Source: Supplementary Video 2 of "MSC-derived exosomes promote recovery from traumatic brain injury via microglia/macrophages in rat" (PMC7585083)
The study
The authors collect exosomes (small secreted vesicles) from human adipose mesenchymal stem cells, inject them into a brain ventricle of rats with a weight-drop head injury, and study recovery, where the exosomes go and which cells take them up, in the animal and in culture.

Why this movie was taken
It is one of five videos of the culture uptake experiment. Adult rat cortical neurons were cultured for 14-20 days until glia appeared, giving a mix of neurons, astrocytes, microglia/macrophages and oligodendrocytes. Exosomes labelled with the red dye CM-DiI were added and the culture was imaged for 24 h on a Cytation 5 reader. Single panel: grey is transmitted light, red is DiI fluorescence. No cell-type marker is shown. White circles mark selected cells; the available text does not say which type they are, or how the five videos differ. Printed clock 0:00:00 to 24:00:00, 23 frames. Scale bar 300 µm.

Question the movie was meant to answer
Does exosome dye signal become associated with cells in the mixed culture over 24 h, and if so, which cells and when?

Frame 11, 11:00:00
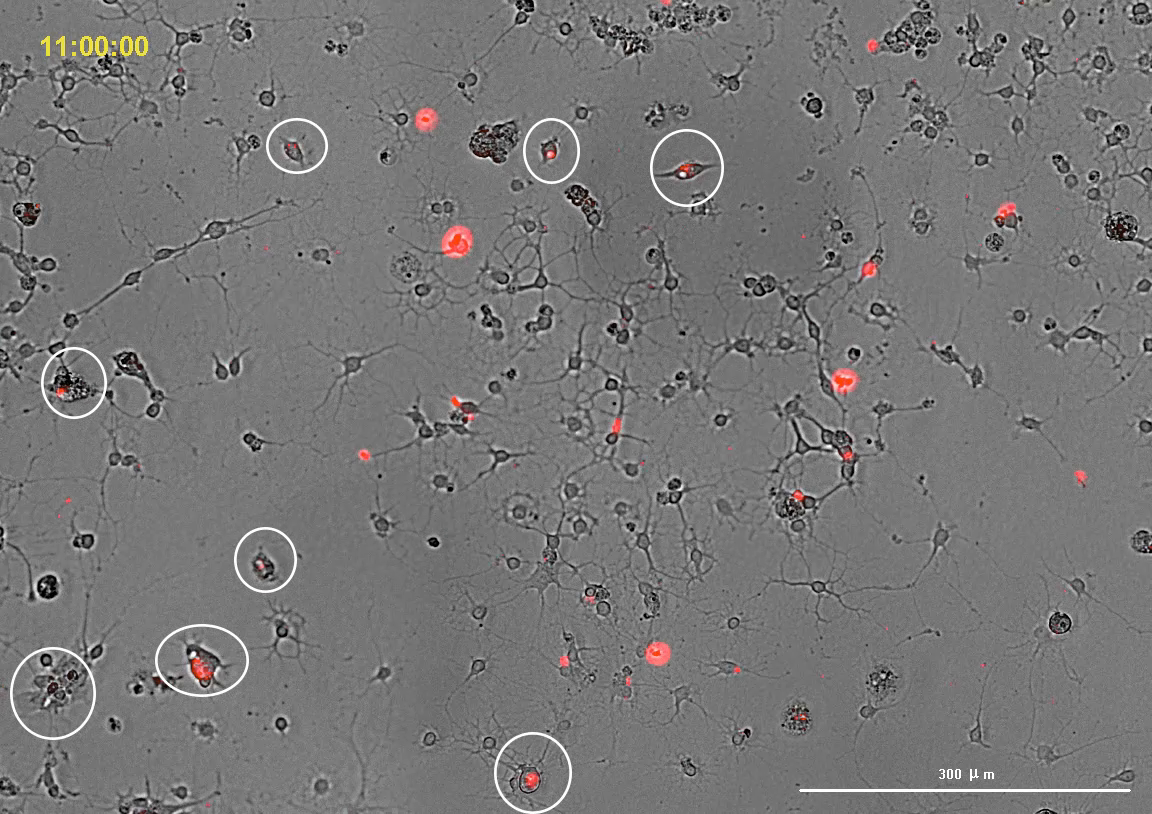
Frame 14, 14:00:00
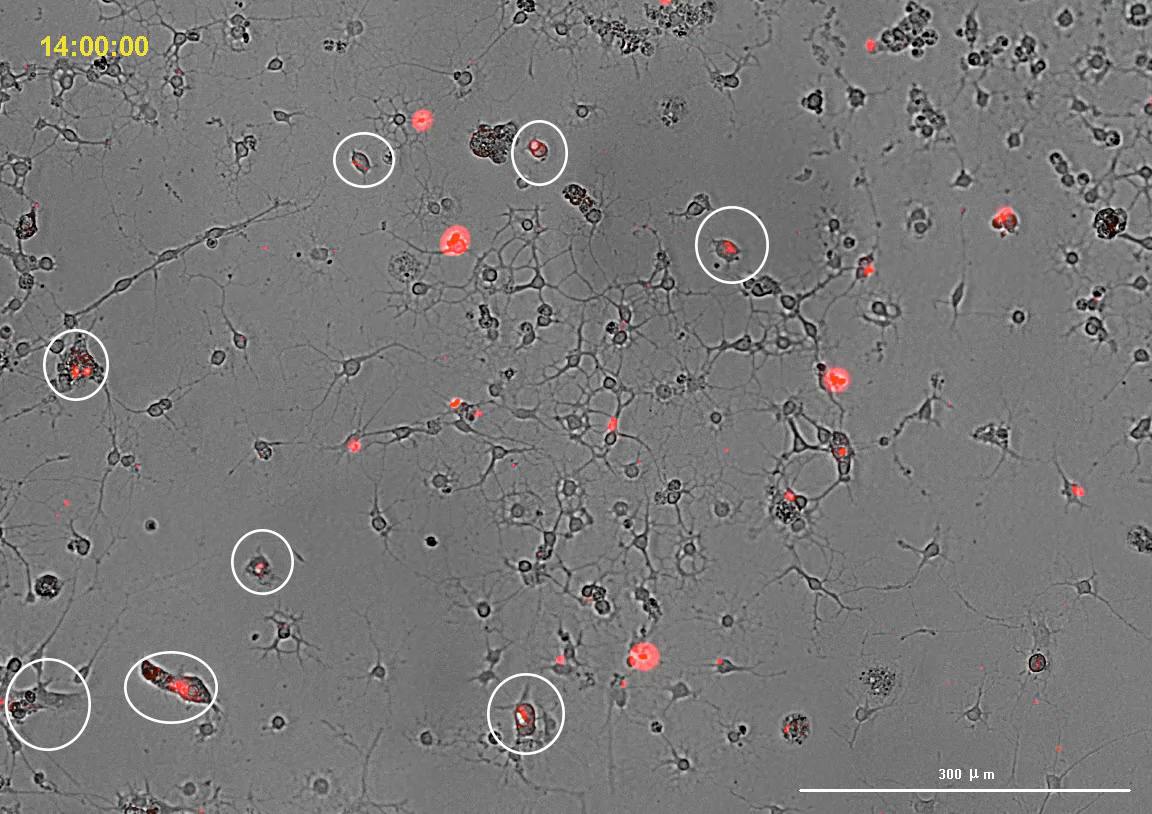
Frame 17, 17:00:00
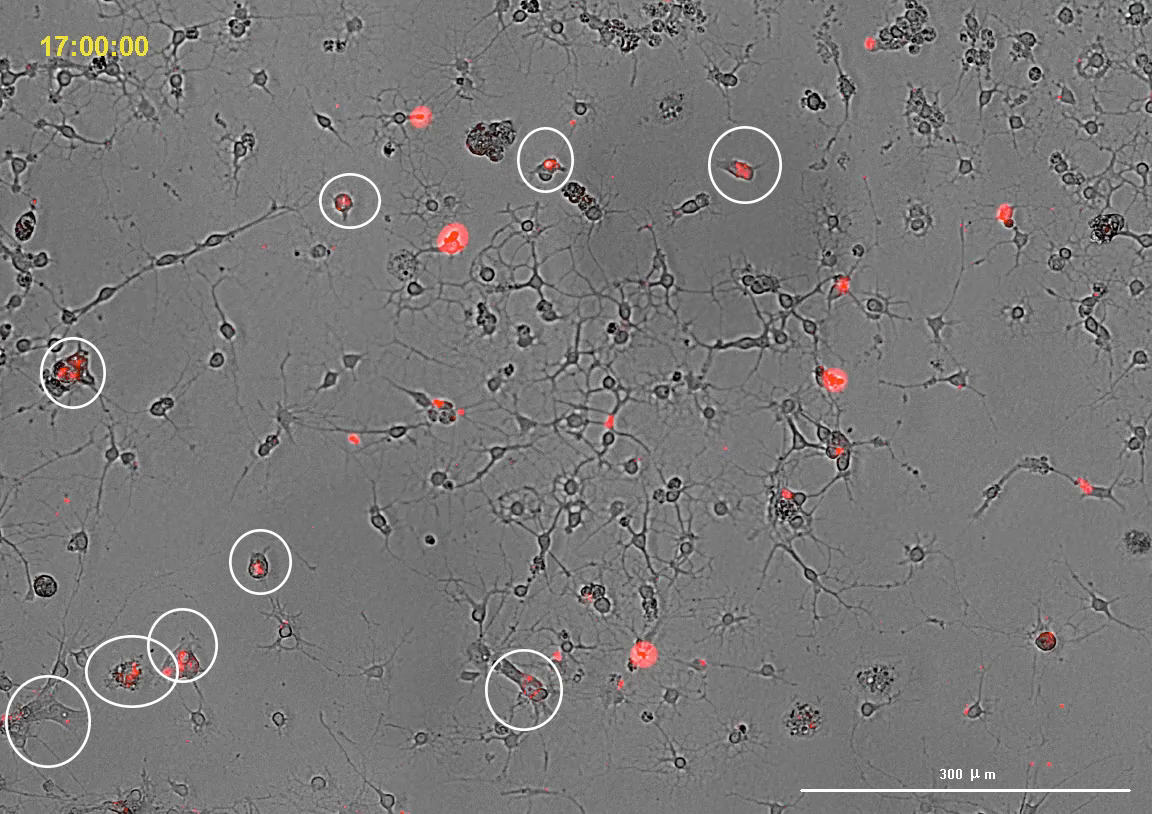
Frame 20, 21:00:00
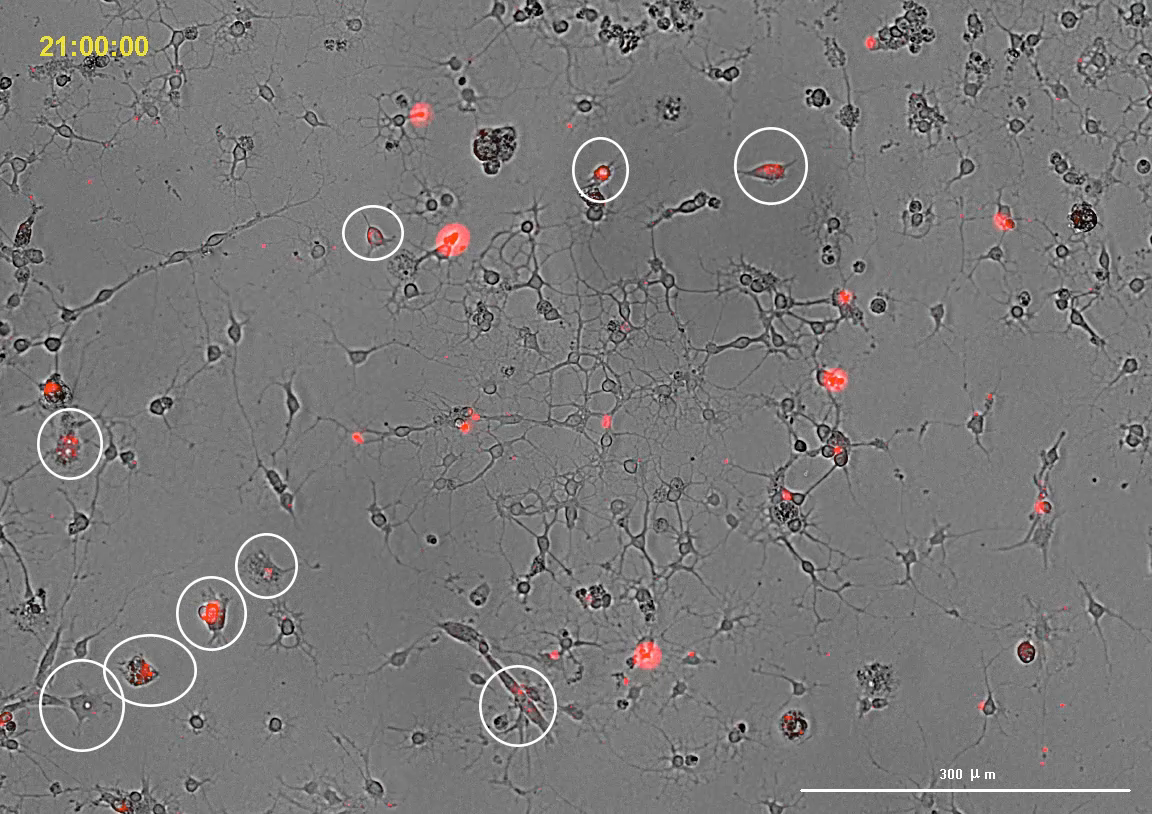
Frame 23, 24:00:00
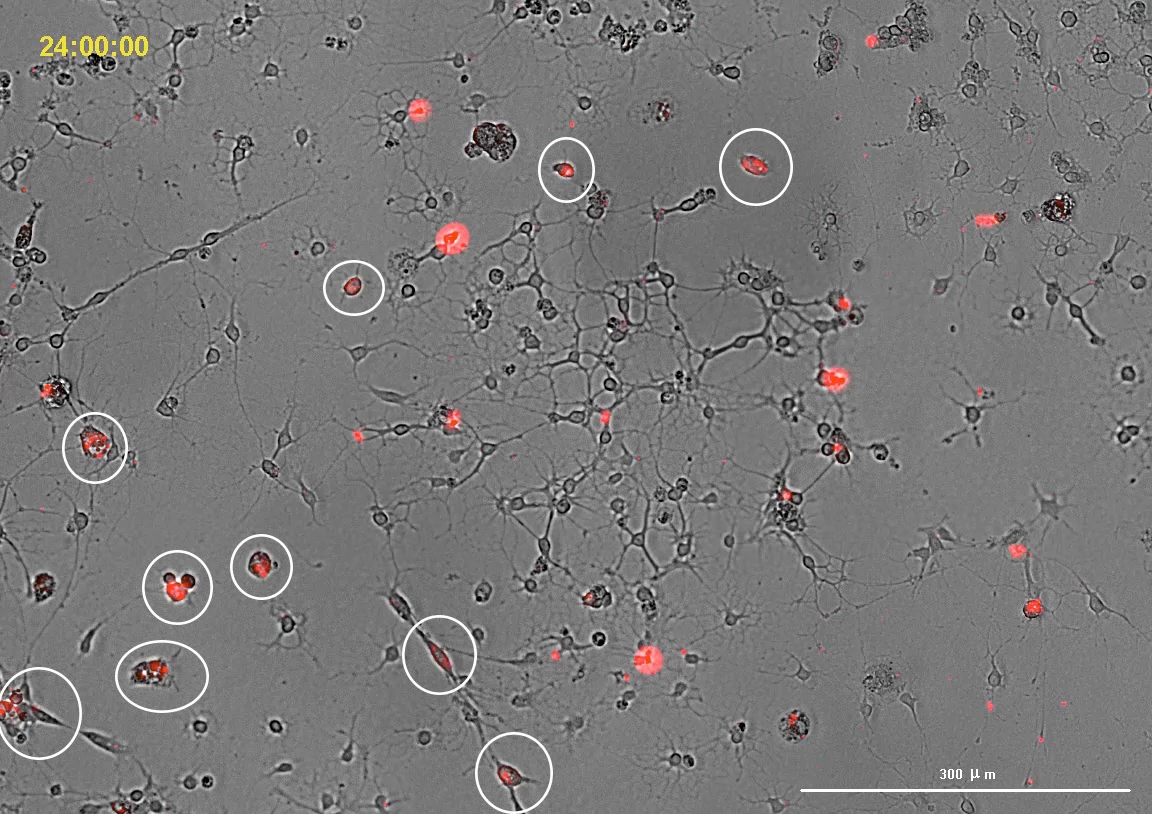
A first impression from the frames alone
A lightly loaded phagocyte-like cell brightens sharply just after a heavily loaded one comes alongside. Seen: the bright cell closes on the first positive cell. Their centres are nearest, at roughly 50 µm, at 22 h, when their margins almost meet, and they are somewhat farther apart at 23-24 h. Over this window the first positive cell, dim for most of the day, reaches its highest signal, above its earlier compact states. No obvious free deposit lies beside it. Inference: dye may pass secondarily between phagocytes, through shed vesicles, nibbled membrane or engulfed fragments. If so, later-positive cells need not have met added exosomes at all, which affects how the 24 h distribution is read. Rounding up and coincidence remain alternatives.

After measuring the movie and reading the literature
A dim scavenger-like cell gains a red-tinged body
In one cell of one movie, red exosome-dye signal rose about fourfold within an hour, mostly in a new round, dark, red-tinged body in or on the cell; a heavily loaded cell was about 15 micrometres away, but where the body and its red came from was not tested.

This is one event in one cell, and the cause could not be tested on this file: there is no dead-cell or cell-type marker, no minute-scale raw imaging and no washed-donor experiment.

The rise itself is real. The first cell to carry dye in the lower left stays dim for most of the day, rises about fourfold between 21 and 22 h, and by 24 h is 2.6 times its earlier maximum, or 2.1 times under an assumed correction for the red overlay in dark pixels. At 22 h the corrected value is only 1.34 times the earlier maximum. The bright neighbour is nearest in that hour, about 52 µm centre to centre.

The pixels add something. At 21 h the cell is spread, with one pink spot. At 22 h a red spot remains in about the same place and a new round, phase-dark, red-tinged body lies beside it, with a black body on the other side. The new body holds just over half of the signal; the old spot also rose. The cell then rounds up. This looks like a phagocyte handling a dead cell or fragment, but engulfment, an outside origin and the identity of the red are inferred.

The body could have come from the neighbour, which bears dark, partly red lobes, and no free body is visible at 21 h. Against this, the margins are about 15 µm apart, no bridge is seen, no donor loss is measured, and nearly half the gain comes as the cells separate. Clipping in the donor means a small loss could be missed.

Across five videos, sharp hourly rises are not commoner beside bright objects (2 of 190 steps) than away from them (27 of 1,751). One of the two is this event and the other a fixed-deposit artefact, so there is no independent repeat. Linking errors make this a weak test. In Video 5 a motile cell closes over a dark round cell and triples in red without a bright neighbour, but that body was not red first, which favours compaction. Most dark bodies in the movies are not red-tinged either (21 of 172 at the start).

The source paper gives population curves and end-point staining and does not discuss this event in the passages read. The nearest known result is cargo passing when one macrophage eats another; microglia also share fibrils through contacts. Second-hand uptake is therefore plausible, but not demonstrated here. The useful caution is narrow: for this cell, late dye cannot be assumed to be direct exosome uptake.

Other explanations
1. Rounding and display weighting of dye already inside: about 25%. For: partner swings x1.9 with shape; screen correction leaves 1.34x the earlier peak at 22 h; the old spot also rose; Video 5 cell triples while compacting round a non-red body. Against: compact frames 3-7 and 17 never reached this level; a separate body appears; 24 h stays at 2.1x after correction.

2. The body came from the loaded neighbour (bleb, fragment, torn piece): about 15%. For: nearest approach in the same hour; that cell carries dark, partly red lobes of similar size at 21-24 h; no other source seen. Against: 15 µm gap, no bridge, no measured donor loss (clipping weakens this), gain continues as they part, 0 independent near-neighbour events in 189 steps.

3. Small-vesicle or dye-diffusion transfer: about 5%. Most of the first-hour gain sits in a discrete body, not puncta.

4. Focus, global gain or other: about 5%. Field total rose only 5% in that hour.

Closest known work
Nearest: PMC6571464 (opened, passages): time-lapse of macrophages in which beads held by a dying macrophage pass to the cell that eats it. Same: cargo gained in a discrete meal. Differs: there donor and engulfment are seen; here donor, engulfment and dye identity are not. Left as new: only a possible exosome-dye example in rat mixed brain culture, unproven.

PMC8527836 (opened, passages): overloaded microglia pass alpha-synuclein fibrils to naive ones through thin contacts, with donor/acceptor and transwell tests. Here no bridge and no donor loss are seen.

PMC10820749 (opened, passages): dying cells pass from Müller glia to microglia in zebrafish retina; handover filmed directly.

PMC10313565 (opened, passages): DiI-labelled vesicles enter microglia more than astrocytes; no secondary transfer in passages read.

PMC10353338 and PMC5699187 (abstracts in search only): DiI can reach unlabelled and dead cells; lipophilic dyes confound uptake studies.

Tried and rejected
Compaction alone: weakened, not eliminated. Donor loss: no loss found; weak test because of clipping and shape swings. Neighbour enrichment: none (2 of 190 near, 27 of 1,751 far), with 0 independent near events. Red-tinged dark bodies as a common food source: not supported as common (21 of 172 and 11 of 87, automatic counts not checked by eye).

Second possible pair in the same movie: the dark granular lower-left cell overlaps the bright cell at 14-16 h; its signal goes from 6.7k (13 h) to 24.0k (17 h) while the bright cell goes from 43k to 36k. True overlap and opposite changes, but identities through frames 14-16 are uncertain and the bright cell later measures 57k. Suggestive only.

